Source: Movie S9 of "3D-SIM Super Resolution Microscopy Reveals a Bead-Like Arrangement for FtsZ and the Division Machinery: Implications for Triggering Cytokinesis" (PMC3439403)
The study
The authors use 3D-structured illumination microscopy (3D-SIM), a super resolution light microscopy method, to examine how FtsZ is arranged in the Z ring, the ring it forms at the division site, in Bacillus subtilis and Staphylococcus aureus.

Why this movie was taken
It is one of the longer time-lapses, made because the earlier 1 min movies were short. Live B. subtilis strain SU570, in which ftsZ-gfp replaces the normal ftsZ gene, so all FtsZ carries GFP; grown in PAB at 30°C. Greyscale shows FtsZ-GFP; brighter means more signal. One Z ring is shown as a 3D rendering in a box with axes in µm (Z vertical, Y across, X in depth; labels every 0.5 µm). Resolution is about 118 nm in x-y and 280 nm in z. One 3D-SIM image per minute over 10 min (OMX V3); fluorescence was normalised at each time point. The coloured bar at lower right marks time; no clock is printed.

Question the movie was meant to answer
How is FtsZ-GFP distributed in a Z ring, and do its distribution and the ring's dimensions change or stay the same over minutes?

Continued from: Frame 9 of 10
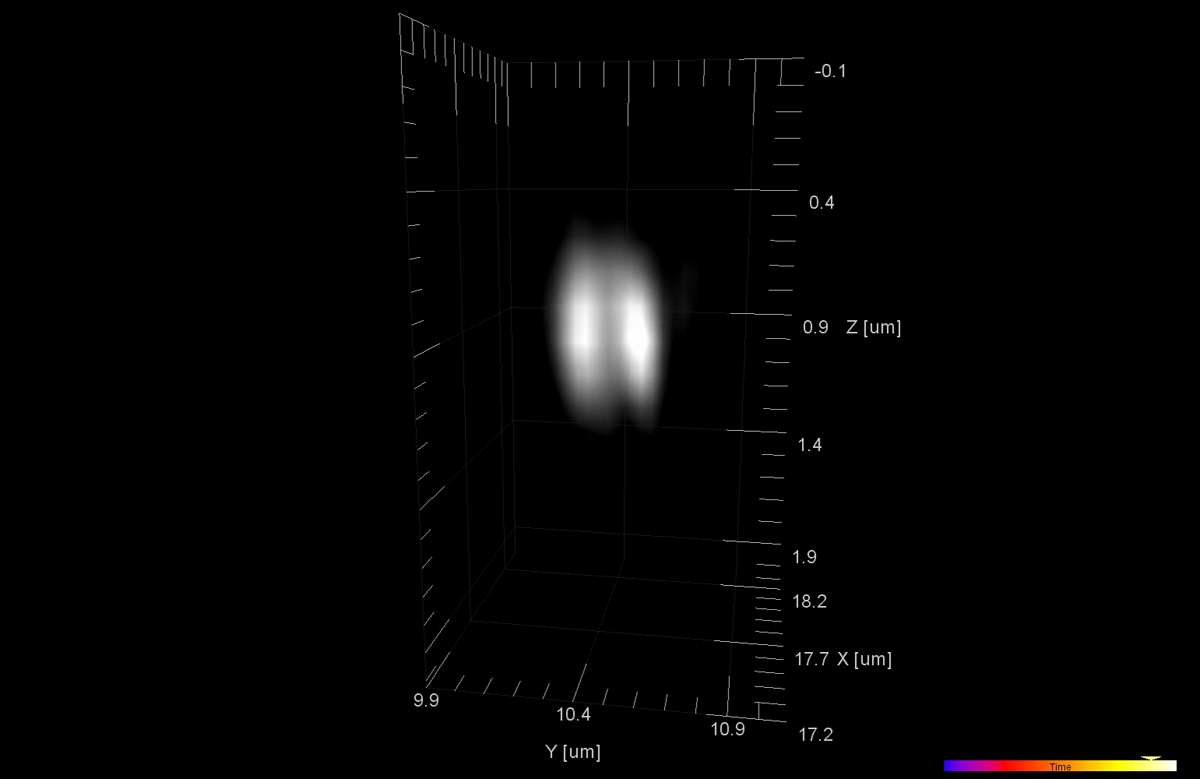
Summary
The cell keeps a Z ring under the membrane at its division site. From other work, it is built of short FtsZ protofilaments that turn over through GTP hydrolysis and guide septal wall synthesis. At 0 min (frame 1) FtsZ surrounded an open centre unevenly, with the highest peak on one flank. That flank was dominant at 2 and 3 min, the flanks were near-matched at 1 min and from 4 to 6 min, the other flank led at 7 min, and near-balance returned at 8 min. The lower arc repeatedly thinned and refilled, leaving an inverted horseshoe at 6 min; in the last frame (9 min) its notch deepened again while FtsZ bridged the top strongly. Treadmilling and exchange with the cytoplasm could both cause this; one-minute sampling cannot separate them.

Over the whole series the ring constricted. The flank peaks came closer at every time point, from about 0.42 µm at 0 min to 0.29 at 4 min, 0.19 at 8 min and 0.17 at 9 min, close to 30 nm per minute. The opening shrank until it was barely resolved, but complete closure is not seen.

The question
Answered for this ring. FtsZ is clearly uneven around the ring, and its pattern changes within minutes: frames 1, 3, 5, 7 and 9 differ in flank balance or in the upper and lower arcs. Normalisation cannot create these differences within a single ring, although axial blur makes the top and bottom less certain.

The dimensions also change. The flank spacing more than halves, the outer width at half-maximum falls from about 0.56 to 0.35 µm (0.65 to 0.45 µm at the faint edge), and height falls by about 0.3 µm, close to the axial resolution. A ring from the same study described as non-constricting, imaged the same way, keeps over 90% of its outer width while its FtsZ pattern also changes, so the narrowing here is not a general effect of the imaging. Tilt alone is unlikely, because the ring also gets shorter. Total FtsZ, subunit paths and generality across cells are not answered by one normalised ring.

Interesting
1. One flank accounts for most of the narrowing, while the other stays nearly in place (frames 1, 5, 7, 9). The septum may grow inward unequally, or symmetric constriction may combine with sideways drift. Drift is plausible: this ring jumps upward at frame 9, and the comparison ring makes the same jump and also slides sideways. Moderate confidence in the movement, low in the cause. Imaging a membrane or wall label with FtsZ would give a fixed cell outline.

2. FtsZ keeps redistributing while the ring narrows, and also in the comparison ring that hardly narrows, so remodelling alone does not signal constriction, and constriction probably does not need a fixed FtsZ pattern. Moderate confidence. From other work, arresting treadmilling with PC190723 after constriction has begun slows it but usually does not stop it (PMC8079713). Imaging every second in vertically held cells, with a septal synthase label, would show whether FtsZ-rich sectors grow inward faster.

3. Faint patches lie outside the inward-moving flank, near where its edge had been (frames 5 and 9). They could be FtsZ left at the periphery, but similar patches appear outside the other flank too (frames 8 and 10), which favours reconstruction noise. Low confidence that they are FtsZ. Repeated imaging within seconds, or single-molecule localisation, would show whether they are real.

